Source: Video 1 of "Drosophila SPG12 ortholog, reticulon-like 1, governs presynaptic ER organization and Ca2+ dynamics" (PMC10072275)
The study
The authors use dissected third-instar Drosophila larvae to ask whether Rtnl1, a reticulon related to the human spastic paraplegia gene RTN2, matters for the ER, calcium and transmission at motor nerve terminals.

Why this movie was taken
It is the wild-type recording, to be compared with an Rtnl1 mutant. The calcium indicator SynapGCaMP6f (green, brighter when calcium rises) is in the postsynaptic muscle membrane and serves as a readout of transmission. The ER marker tdTom::Sec61β (magenta) is expressed in the Type Is motor neuron. According to the methods, these recordings are of a muscle 1, Type Is neuromuscular junction (segments A4-A6). The cut nerve is stimulated at 1 Hz through a suction pipette; the stimulation period is marked "STIM". Single panel, live widefield imaging at 50 frames per second; the printed clock runs from 00:00 to 00:19 (seconds). Glutamate in the bath limits muscle contraction, but some movement can remain. Scale bar 10 µm.

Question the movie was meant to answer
Does postsynaptic calcium signal change with low-frequency nerve stimulation in wild type, and if so when, where and how much?

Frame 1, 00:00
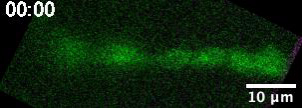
This is a synapse at rest: a Type Is motor terminal lying on muscle 1 as a chain of boutons. Normally, an action potential opens calcium channels at the bouton active zones, vesicles release glutamate, and muscle glutamate receptors facing those sites open. These receptors pass some calcium as well as sodium, so SynapGCaMP6f, held in the muscle membrane around each bouton, reports release indirectly, from the receiving side. The neuron's ER, marked by tdTom::Sec61β, runs through the axon and boutons and can take up or release calcium; Rtnl1 helps shape it. The experiment will ask how strongly, where and how reliably the wild-type muscle responds to each 1 Hz nerve impulse, setting the reference for the mutant.

No STIM mark is present, and the indicator glows dimly in about five or six patches along roughly 45 µm, joined by fainter stretches. The patches probably correspond to postsynaptic membrane around single boutons or small groups of them. This glow is best read as resting indicator fluorescence, so brighter patches may simply hold more sensor or sit in better focus; one frame cannot exclude spontaneous release. Presynaptic ER is not distinguishable along the terminal at this display level, so its organisation cannot be judged here.

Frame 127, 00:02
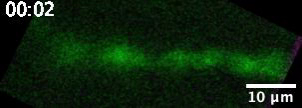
The synapse is still unstimulated, yet it is probably not silent: vesicles seem to fuse spontaneously, each fusion opening glutamate receptors on a small patch of muscle membrane. Between 0 and 2.5 s, with no STIM mark, SynapGCaMP6f brightens locally while neighbouring boutons stay near their resting glow. Two spots appear in the middle boutons within the first half-second and are gone by about 1 s. Another, in the inner bouton of the end pair, rises in two steps after 1 s, peaks near 1.7 s and fades by about 2.2 s. The large second bouton then brightens from about 2 s and is still raised now.

A nerve impulse would be expected to raise calcium at many boutons together, and no such terminal-wide flash appears here. The two-step spot stays above half-height for about 0.8 s, whereas in other work a single-vesicle signal from this sensor decays with a time constant near 0.1 s (PMC12224541). It may therefore reflect repeated release at neighbouring sites, or a slight change of focus. This local activity is the background against which evoked responses must be judged.

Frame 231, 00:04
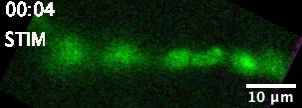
The motor neuron is now firing on command, and release is happening at every visible bouton together. Until then activity stays local: the large second bouton's glow settles, one spot flares in a middle bouton near 2.9 s and fades within about 0.5 s, and a weaker one appears in the other middle bouton near 3.9 s. STIM appears at 4.56 s with the chain still at rest, and in the next frame, about 40 ms later, SynapGCaMP6f brightens at all boutons. This is the near-synchronous rise missing before: the impulse probably invades the whole terminal, opens presynaptic calcium channels and triggers glutamate release, letting calcium into muscle through its receptors.

The large second bouton gains least at this instant, and the outermost bouton of the end pair, which had dimmed steadily since the start, rises from a low level. Active zones that released, sensor amount and focus could all contribute, but one frame this early in the rise cannot rank the boutons. Whether the signal falls and recurs each second will test whether it follows the stimulus.

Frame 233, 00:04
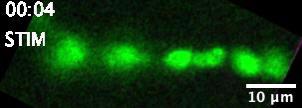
The muscle's response to this impulse is still building at every bouton in view. Only about 40 ms after the previous frame, SynapGCaMP6f is much brighter along the chain, while the gaps between boutons stay dim, so calcium remains concentrated near the release sites. At 1 Hz a second impulse is unlikely so soon. Glutamate-receptor currents at this synapse usually last only tens of milliseconds, so the climb probably reflects calcium accumulating and the indicator catching up.

The boutons climb in step: each has covered roughly half of its eventual rise, including the large second bouton and the outermost one, which looked weak a moment ago. That fits one impulse reaching all of them at nearly the same time. The middle bouton and the inner bouton of the end pair are brightest, but both approach display saturation, so their lead cannot be measured. A small side bouton shows a bright rim, as expected if muscle membrane wraps it. The boutons barely shift, so movement alone cannot explain the gain.

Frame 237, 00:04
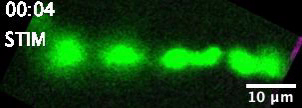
Calcium-bound sensor is still accumulating in the muscle around every bouton, and the climb is nearly complete. In about 80 ms SynapGCaMP6f brightens along the chain, and the light around each bouton reaches roughly nine-tenths or more of its final rise. So fast and shared a climb fits one synchronous bout of release, with the indicator still binding calcium that entered through glutamate receptors.

The dimmer outermost bouton of the end pair seems to catch up with its neighbour, but it rises at the same pace from a lower start. Its neighbour has reached display saturation and can no longer show its own gain. The bridge between them fills in, which blur and saturation could produce, so calcium spread is not shown; wider gaps stay dim.

The boutons also shift together by a little under 1 µm. Shifts of this size occur between frames at rest too, as the image is aligned, so they do not reveal a twitch. The ER-channel strip at the field edge behaves as it did before the impulse and is an alignment effect, not ER reorganisation.

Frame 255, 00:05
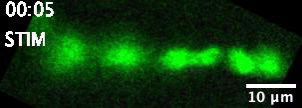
The muscle is now clearing the calcium from this impulse. SynapGCaMP6f stays at or near its peak for roughly the first tenth of a second, then fades at every bouton over the next 0.2 to 0.3 s. Receptor channels have probably long closed, so the decline would reflect calcium diffusing away, binding buffers and being removed by muscle pumps and exchangers. Unbinding from the indicator alone is probably too quick to set this pace: in other work single-vesicle signals from this sensor decay with a time constant near 0.1 s (PMC12224541).

The isolated end bouton and the smaller middle bouton dim fastest, while the end pair and the larger middle bouton hold their signal longest. Display saturation hides the early fall at the brighter boutons, and the unsaturated light around the isolated bouton fades about as slowly as around most others, so faster clearance there is not shown.

The ER-channel strip at the field edge disappears as the field begins to slide by about 1 µm along the chain, which fits the muscle starting to move. The fall supports a discrete evoked transient; its recurrence at 1 Hz remains untested.

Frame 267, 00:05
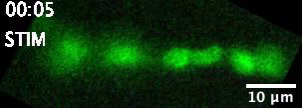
The muscle is still clearing the first impulse's calcium, and no second response has started. Over about 0.24 s SynapGCaMP6f falls steadily at every bouton without a new rise. The next impulse at 1 Hz is probably only a few tenths of a second away, so the synapse is in the late part of its recovery. The fall is much slower than the initial climb, as expected when entry is brief but calcium removal and unbinding from the indicator take longer.

The end pair now separates: the outermost bouton loses its bright core and becomes a diffuse glow, while its neighbour keeps a compact bright centre. My earlier statement that this pair holds its signal longest therefore applies mainly to the inner bouton. That bouton may have received more calcium or hold more sensor, though its earlier display saturation hid part of its decline, and slight defocus could soften the outer one. Any signal remaining when the next impulse arrives would raise the starting level for that response.

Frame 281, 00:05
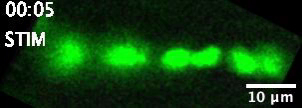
The motor neuron has fired again, and the muscle is answering with a second calcium transient. SynapGCaMP6f kept fading to a low at about 5.5 s, then within roughly 0.1 s brightened at every bouton. This rise starts about 0.96 s after the first, as expected if each nerve impulse triggers its own bout of release, so the recurrence that earlier notes left untested is now seen once. A slow focus drift would not produce this timing.

Calcium signal had mostly, but not completely, cleared beforehand: roughly a fifth to a third of the displayed first rise remained at each bouton, so this response starts above rest and carry-over is real. All boutons, including the outermost of the end pair, climb in step. The outermost only looks later because it is dimmer and reaches display saturation after its neighbour. That again fits one impulse invading the whole terminal. Because several boutons already saturate the display, whether the second response matches the first cannot yet be judged.

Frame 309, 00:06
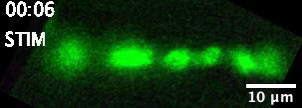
The muscle has completed the climb of its second response and is again clearing calcium, so transmission has produced two separate transients about a second apart. SynapGCaMP6f rises for roughly another 0.1 s at every bouton, stays near its peak until about 5.8 s, then falls over the next 0.4 s. This repeats the fast-entry, slow-removal pattern of the first impulse.

The isolated end bouton again fades early, the outermost bouton of the end pair again turns diffuse beside its compact neighbour, and the bridge of the middle pair fades. The large second bouton now holds the most signal, although it too falls steadily. Bouton cores saturate the display, but the unsaturated light around them peaks at 2 to 16% above the first response at five boutons and about a third above it at the large one. Carry-over could account for the smaller gains; at the large bouton, more release or better focus may add to it.

Focus is a real possibility, because the field slides about 1.5 µm past the aligned chain in this interval, so the muscle is probably moving.

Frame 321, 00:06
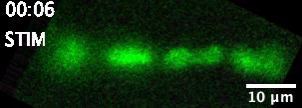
The muscle is still clearing calcium from the second impulse, and no third response has begun. Over about 0.24 s SynapGCaMP6f falls gradually at every bouton, much as it did at this stage of the first cycle. The larger middle bouton and the end pair lose most: the inner bouton of the pair loses its compact centre and now resembles its diffuse neighbour. The large second bouton's saturated core shrinks to a narrow strip, and it still holds the most signal, which could mean more calcium entry, more sensor or better focus.

The isolated end bouton changes least, yet it is not at rest, since it remains about twice as bright as before stimulation. Across the chain, roughly a quarter to a half of the displayed rise is still present. At 1 Hz the third impulse is probably due within about 0.1 to 0.2 s, so that response should start clearly above rest, most of all at the large second bouton. Calcium removal is therefore too slow to reset the muscle fully within one second.

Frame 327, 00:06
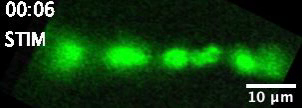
The motor neuron has fired a third time, and the muscle is starting a third calcium transient about 0.96 s after the second. SynapGCaMP6f keeps fading to a low near 6.5 s, then jumps at every bouton within a few hundredths of a second. One-for-one following of three impulses makes chance spontaneous release or slow drift very unlikely as the cause.

All boutons, including the outermost of the end pair, have covered a similar share of their eventual climb, so this impulse too seems to reach the whole terminal at nearly the same time. The large second bouton begins from the highest level, so carry-over may lift its response, and every bouton starts somewhat above rest. The smaller middle bouton now resolves into bead-like bright parts, possibly separate lobes of postsynaptic membrane.

The field has by now slid about 3 µm past the aligned chain, building up since the first impulse. The muscle is therefore probably contracting or being pulled, which may change focus and sharpen outlines, but so gradual a slide cannot explain a jump this sudden.

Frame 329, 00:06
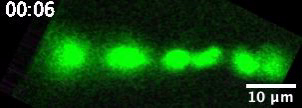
The muscle's third calcium transient is still building at every bouton. In about 40 ms, SynapGCaMP6f brightens along the chain: the isolated end bouton, which had trailed the large second bouton, gains a saturated core, and the outermost bouton of the end pair brightens but remains dimmer than its neighbour. This repeats the earlier sequence, in which calcium enters during a brief release bout and the indicator catches up afterward.

The STIM mark has gone while the signal still climbs, which fits a response outlasting its trigger. The mark had stayed on without a break for about 2 s, including the falls between impulses, so it marks the stimulation period and not single pulses. Its loss therefore suggests that the train has ended with this third impulse; an absent rise near 7.5 s would confirm it.

The middle bouton's bead-like parts merge, probably through display saturation and blur rather than structural change. The field continues its slow slide past the chain, so muscle movement accompanies the train as a gradual displacement, with no separate jump visible at this impulse.

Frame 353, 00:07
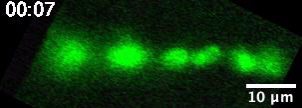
The muscle finishes the climb of its third response and turns to clearing calcium, so all three transients follow the same course. SynapGCaMP6f peaks within roughly 0.1 s, then falls at every bouton over the next 0.3 to 0.4 s. The slow fall again probably combines calcium removal by the muscle with unbinding from the indicator.

The large second bouton keeps the brightest core, followed by the inner bouton of the end pair, while the isolated end bouton and outermost bouton become diffuse. The outermost bouton's place below its neighbour has repeated, favouring a lasting difference in synapse, sensor amount or focus. The large bouton's lead has not: it holds signal longest after the second and third impulses but not after the first, so carry-over, more release or changed focus may have raised it. The middle bouton's bead-like lobes reappear as it dims, supporting saturation and blur as the cause of their merging.

The field has now slid about 4 µm past the aligned chain, so changed focus must be taken seriously. STIM stays absent, so whether a fourth impulse follows near 7.5 s remains open.

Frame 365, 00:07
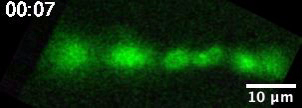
The muscle is still clearing calcium from the third impulse, and no fourth response has begun. Over about 0.24 s SynapGCaMP6f falls at every bouton. The larger middle bouton, the large second bouton and the isolated end bouton lose most; the large one's saturated core breaks into a mottled centre, while the inner bouton of the end pair keeps only a small bright centre beside its diffuse neighbour. The isolated end bouton is still about twice as bright as before stimulation, so calcium, changed focus or both keep it above rest.

The large bouton leaves display saturation at roughly the same stage as in the second cycle. The signal left just before an impulse was only modestly higher before the third than before the second, so calcium may build up a little from one impulse to the next, most clearly at this bouton, which remains brightest.

The field is now displaced by about 5 µm, its furthest so far, so muscle movement has outlasted the last impulse. STIM is still absent, but on the established rhythm a fourth impulse would be due within the next few tenths of a second.

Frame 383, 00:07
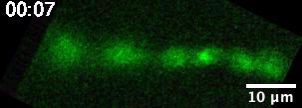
The muscle has now cleared most of the third impulse's calcium, and the motor neuron has not produced a fourth terminal-wide response. SynapGCaMP6f keeps fading at nearly every bouton to about 7.66 s. A rise was due near 7.5 s, and STIM is still absent, so stimulation has probably ended. A slightly late pulse is not yet excluded.

The large second bouton loses its bright core and no longer leads, and the end pair becomes nearly equal. Its lead was therefore probably largely evoked calcium, although focus may have changed too, because the field has begun to slide back by about 1 µm as the muscle starts to relax.

The smaller middle bouton alone moves the other way: from about 7.4 s one compact spot brightens and persists while its neighbours dim. A few vesicle fusions would do this, spontaneous as before stimulation or delayed after the train, since an impulse should have recruited the other boutons too. The isolated end bouton remains about one and a half times its resting brightness, so recovery is not complete.

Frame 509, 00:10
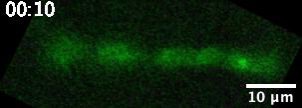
The synapse is back to local activity: evoked transmission has ended, and the muscle is returning toward rest. Impulses due near 8.5 and 9.5 s bring no terminal-wide SynapGCaMP6f rise, and STIM stays absent. The late pulse I left open is now unlikely, making the three transients a short train.

Release probably continues at scattered sites. The spot in the smaller middle bouton dims by about 8.3 s and flares again, peaking near 9 s. Weaker spots appear at about the same time in the other middle bouton and the inner bouton of the end pair, but the remaining boutons do not join. All have faded by about 9.8 s, and a compact spot then appears in the inner bouton near 10 s. Spontaneous vesicle fusion fits this better than one impulse, and several quanta may add up.

The field slides back to its starting position by about 9.2 s, so the muscle has probably relaxed. The isolated end bouton, raised until about 8.6 s, returns to its resting glow over the same period. Changing focus may therefore explain part of its loss, alongside residual calcium clearance.

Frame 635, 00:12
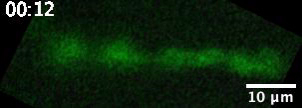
The synapse remains between trains: the muscle is near rest, and the motor neuron probably releases only occasional vesicles at scattered sites. From about 10.2 to 12.7 s there is no STIM mark and no terminal-wide SynapGCaMP6f rise. The spot in the inner bouton of the end pair is fading by 10.6 s and gone by 11 s, while the larger middle bouton brightens briefly near 10.3 to 10.6 s. The smaller middle bouton then brightens from about 11.3 s in two bouts, peaking near 11.5 and 12.05 s, and has mostly dimmed now, while the inner end bouton brightens near 11.8 s.

Each bout lasts about half a second, longer than the signal from one vesicle would be expected to last with this sensor, so the middle-bouton signal probably combines several fusions, though small changes of focus could contribute. Background glow shows no further steady fall, so evoked calcium has probably cleared. The field no longer slides, so the muscle movement that accompanied the train has ended too, and activity here goes on without it.

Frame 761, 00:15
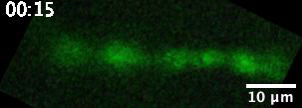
The synapse is still between trains: the motor neuron probably releases vesicles at scattered sites, with no impulse invading the whole terminal. From about 12.7 to 15.2 s STIM stays absent, and SynapGCaMP6f brightens in different boutons at different times. Both middle boutons gain compact spots near 13.5 to 14 s; the smaller one's fades by 14.4 s, while the larger bouton brightens again near 14.6 s. The inner bouton of the end pair brightens from about 13.5 s, stays strong from 14 to 14.8 s and is now declining, while its outer neighbour remains diffuse. The large second bouton dims until about 14 s, then brightens through the current frame.

The inner bouton's signal far outlasts a single-quantum event, so several fusions probably add up. Refocusing could contribute, because outlines sharpen there while the isolated end bouton blurs and dims. Evoked responses differ by recruiting all boutons together, so synchrony separates them from this activity better than brightness at any one bouton.

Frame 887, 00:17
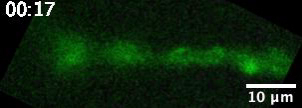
The synapse is still between trains, and the motor neuron probably keeps releasing vesicles locally, with the active site moving from bouton to bouton. From about 15.2 to 17.7 s there is no STIM mark and no terminal-wide SynapGCaMP6f rise. The large second bouton fades within about half a second. Compact spots appear in the middle bouton next to it near 16 to 16.5 s and are gone by 16.9 s, when its partner flares and then fades over the next 0.8 s; the large second bouton brightens modestly at about the same time. These signals last about 0.6 to 0.9 s, so several fusions probably add up in each.

The inner bouton of the end pair, which I called declining, is strong again near 16 to 16.5 s. It dims by 17.3 s, and a compact spot now lights one edge, probably muscle membrane facing a different active zone.

The isolated end bouton regains a broad, diffuse glow by 16.5 s and keeps it. With no impulse, refocusing fits this best, making defocus a likely part of its earlier dimming, though local release could contribute.

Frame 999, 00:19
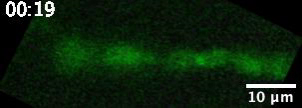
The synapse ends the recording between trains, with the motor neuron probably still releasing occasional vesicles at scattered sites. From 17.7 s to the end there is no STIM mark and no terminal-wide SynapGCaMP6f rise. The spot on the inner bouton of the end pair is brightest near 17.9 s and fades by about 18.4 s; another returns just as bright from about 18.6 to 19.1 s and is gone by 19.4 s. The smaller middle bouton beside it flares from about 18.2 s, stays bright to about 19 s and is largely dim by 19.4 s. A smaller spot then appears near 19.6 s where the two middle boutons meet, probably muscle facing another active zone.

The isolated end bouton loses its broad glow by about 18.5 s and stays dim, so refocusing probably contributes there.

Overall, wild-type muscle answered three impulses with three transients across every visible bouton, each mostly but not fully cleared when the next began. Display saturation leaves their true size unmeasured, and presynaptic ER was never resolved.

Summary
A Type Is motor neuron signals to muscle 1 by releasing glutamate from its boutons. Muscle receptors then admit calcium, which SynapGCaMP6f reports around each bouton. From 0 to about 4.6 s the muscle stayed near rest, with brief local spots that probably reflect spontaneous vesicle fusion. STIM was shown without a break from about 4.56 to 6.54 s, and calcium signal began to rise at every visible bouton within about 40 ms of its onset. Second and third rises began near 5.55 and 6.5 s, about 0.96 s apart, as expected if each nerve impulse triggers one bout of release. Boutons rose in step and each climb took about 0.2 s. The fall to half-height took roughly 0.3 to 0.5 s in most cases, and probably combined calcium removal by the muscle with unbinding from the indicator. About a fifth to a half of the displayed rise remained when the next impulse came. STIM disappeared during the third response, and no fourth followed. The muscle slid by about 4 to 5 µm during and after the train and returned by about 9.2 s. From about 7.7 s to the end, only scattered local spots appeared. The neuron's ER was never resolved in the boutons, so its behaviour is unknown.

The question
The movie answers when and where clearly, but how much only partly. Postsynaptic calcium signal does change with 1 Hz stimulation in this wild-type junction: three terminal-wide transients occur between about 4.6 and 7.7 s and stop when stimulation ends. The signal rises around all visible boutons while wide gaps stay dim, as the bright 00:05 and 00:06 STIM frames show against the dim 00:00 and 00:19 frames. By about 8 s the total signal is close to its resting level. Displayed brightness rises at least 2.5- to 3.5-fold at each bouton; this is a lower limit, because bouton cores saturate the display. Unsaturated light around the boutons suggests three responses of similar size, except at the large second bouton, where the second and third are about a third larger than the first. This is one junction without a mutant, so it cannot show what Rtnl1 does.

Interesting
First, local spots keep returning, especially in the middle boutons and inner end bouton, and many stay bright for half a second or more. In other work one vesicle's signal with this sensor decays with a time constant near 0.1 s (PMC12224541), so several quanta probably add up, or some active zones release in bouts. Confidence is moderate, because movement changes focus. Recording in tetrodotoxin with a static membrane marker, then staining for Bruchpilot, would test this.

Second, the muscle moves although bath glutamate should limit contraction. The slide builds over the train, is largest about 0.8 s after the third impulse, and relaxes over the next 2 s, when most calcium signal has already gone. Confidence that tissue moved is high, since the field slides past the aligned chain; whether this muscle contracted or a neighbour pulled it is unknown. Imaging neighbouring muscles, or a preparation that cannot contract, would separate these.

Third, the large second bouton gained prominence in the second and third responses, then lost its lead after stimulation. Short-term facilitation or carry-over could do this. Confidence is low, given saturation and the movement just described. Unsaturated recordings of longer trains at several frequencies, alongside electrophysiology, would test it.

